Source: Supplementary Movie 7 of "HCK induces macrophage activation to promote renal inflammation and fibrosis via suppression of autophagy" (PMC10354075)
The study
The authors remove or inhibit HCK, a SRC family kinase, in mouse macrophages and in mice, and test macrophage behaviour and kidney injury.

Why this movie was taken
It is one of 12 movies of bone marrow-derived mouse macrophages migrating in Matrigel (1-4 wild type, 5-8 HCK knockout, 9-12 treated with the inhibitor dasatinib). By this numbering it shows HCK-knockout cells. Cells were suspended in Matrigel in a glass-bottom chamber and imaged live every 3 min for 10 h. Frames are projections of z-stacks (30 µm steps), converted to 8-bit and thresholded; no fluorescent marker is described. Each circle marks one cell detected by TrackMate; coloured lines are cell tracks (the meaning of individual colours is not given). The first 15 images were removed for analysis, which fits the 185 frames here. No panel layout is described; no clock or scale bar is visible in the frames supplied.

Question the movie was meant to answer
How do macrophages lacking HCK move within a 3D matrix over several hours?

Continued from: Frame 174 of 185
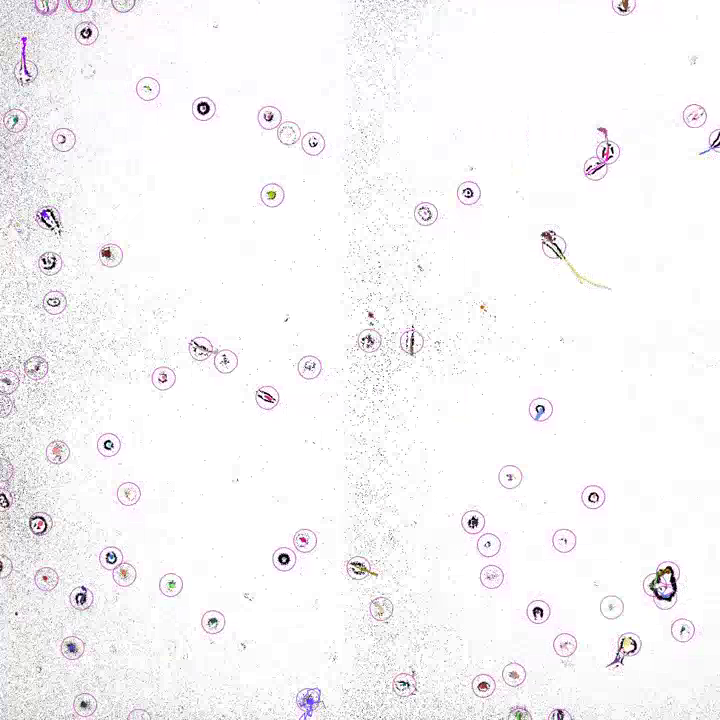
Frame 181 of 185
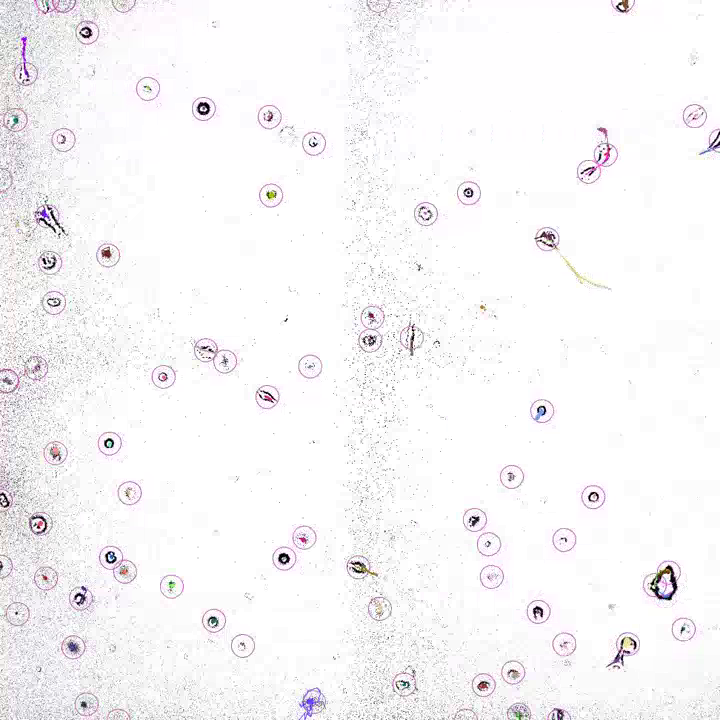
The leading macrophage draws in its rear against its compact neighbour and then begins to turn. Over these 21 minutes its long body shortens, mostly in the second half of the interval, until the two cells form one broad, irregular outline. The combined centre shifts by just under half a detection-circle diameter. Rear contraction and adhesion release therefore probably still work. Late in the interval a narrow pair of edges swings away from the old track and reaches about a quarter of a circle diameter past the neighbour's far side. Most likely the front is sliding beside, over or under the neighbour rather than being fully blocked, although the neighbour could have sent out this process itself. The projection cannot separate contact from overlap in depth, and nothing here shows fusion or engulfment.

The upper macrophage's outer outline advances about a third of a circle diameter, and the inner one follows less. This widening gap fits two cells or one stretching body. The upper large shaded-side cell lengthens its process again without travelling, and the elongated cell above it nearly stalls. The rod near the line between the two halves, by contrast, keeps shifting along its length. Most others hold their positions, so slow adaptation alone is now a poor explanation for them, though the late rod shows it may still apply to a few.

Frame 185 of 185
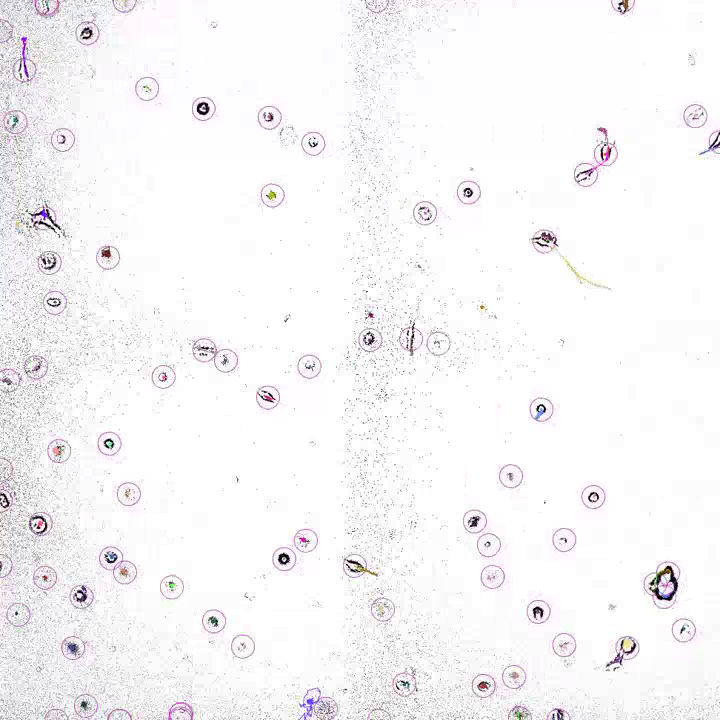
The leading macrophage keeps turning alongside its compact neighbour over these last 12 minutes. The joint centre shifts by less than a fifth of a detection-circle diameter, but paired edges now point past the neighbour at an angle to the old track, and their tip lies about a third of a diameter beyond where the neighbour's edge used to be. The front has therefore probably found a new heading while the body lags, although the neighbour may own this process.

The upper macrophage's outer outline edges about a fifth of a diameter further from the inner one, which holds still. This continued separation leans toward two cells, but a stretched body remains possible. The upper large shaded-side cell becomes more angular and multipolar, probably because competing actin-driven protrusions pull in several directions, so it reshapes without travelling.

Nearly all other macrophages hold position. Across these nine hours, the presumed HCK-knockout cells could polarise, protrude, contract and sometimes move efficiently, yet few sustained travel. In other work, elongated 3D migration is reduced in macrophages lacking HCK [PMC4594015]. Stillness alone does not show that here: most cells also stay put in three of the paper's wild-type movies.

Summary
To cross Matrigel, a macrophage must push out an actin-driven front, grip the matrix, open or find a path, and retract its rear. Times count from the first frame shown; the trimmed images add about 45 min. For roughly the first 3 h, these presumed HCK-knockout cells mostly reshaped in place. From about 3 to 5 h (frames 63-98) a few became elongated, and the best-polarised cell stretched into a spindle toward a compact neighbour. It reversed soon after 5 h (clear by frame 111), splayed its front at about 6.4 h (frame 128), reached its furthest point at about 7.4 h, then turned back, speeding up around 8 h (frame 161) and meeting the neighbour by about 8.6 h (frame 172). There its rear drew in and a tip, probably its own, swung past the neighbour. The elongated cell at the upper shaded edge moved just over one detection-circle diameter by the end (9.2 h), much of it in about 40 min from frame 161. A faint cell near the line between the two halves became a slim rod only after 7.5 h. One sharply outlined compact cell vanished in place at about 5.4 h (frames 109-111), through death or loss of focus. Most cells ended compact and near where they started. The motor therefore works, but rarely gives sustained travel, probably because fronts change direction and intact matrix resists them.

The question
Most of these macrophages barely translocate. Of 62 cells that could be followed, seven moved more than half a detection-circle diameter (about 11%) and three more than one. That minority moves in slow, intermittent, elongated steps, with occasional fast bursts and reversals that cancel progress. The movie answers how these cells move clearly for visible cells in projection, but only partly overall: 30 µm z-steps hide vertical movement, and faint cells cannot be judged. Comparing frames 1 and 185 shows the stationary majority; frames 78, 98, 128, 161 and 185 show the leading cell's advance, reversal and return. That HCK loss causes the poor movement is not shown. Measured the same way, 5-12% of cells moved that far in three wild-type movies (1-3), 9% in another knockout movie (6) and 5% in one dasatinib movie (10), so the share of movers in these single movies does not separate the groups. Any difference would have to come from speed and persistence pooled over all movies, and dasatinib inhibits other kinases besides HCK.

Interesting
First, motile cells shuttle. The leading cell reverses twice, a spindle near the line between the halves goes one way by frame 111 and back past its starting point by frame 185, and a cell midway along the shaded half goes out by frame 118 and partly returns. They may reuse tunnels they opened. I am confident of the shuttling but only moderately of the tunnels; fluorescent or quenched-substrate Matrigel with a protease inhibitor would test this.

Second, some cells protrude for hours without moving their bodies. The upper large shaded-side cell pushes a process out on one side by frame 118, replaces it with one on the other side by 161, and is multipolar at 185; the cell beside the touching pair shows a thin process from about frame 60 to the end. Protrusion may be uncoupled from stable adhesion or matrix degradation. The pattern is clear, the cause uncertain; imaging F-actin, podosomes and traction, with HCK re-expression, would help.

Third, the upper macrophage's outline is double at frame 128, one body with broken outline ahead of it at 153, and double again at 185. It could be a stretching cell, overlapping cells or, less likely, a division. My confidence is low; nuclear and membrane labels with finer z-steps would decide.

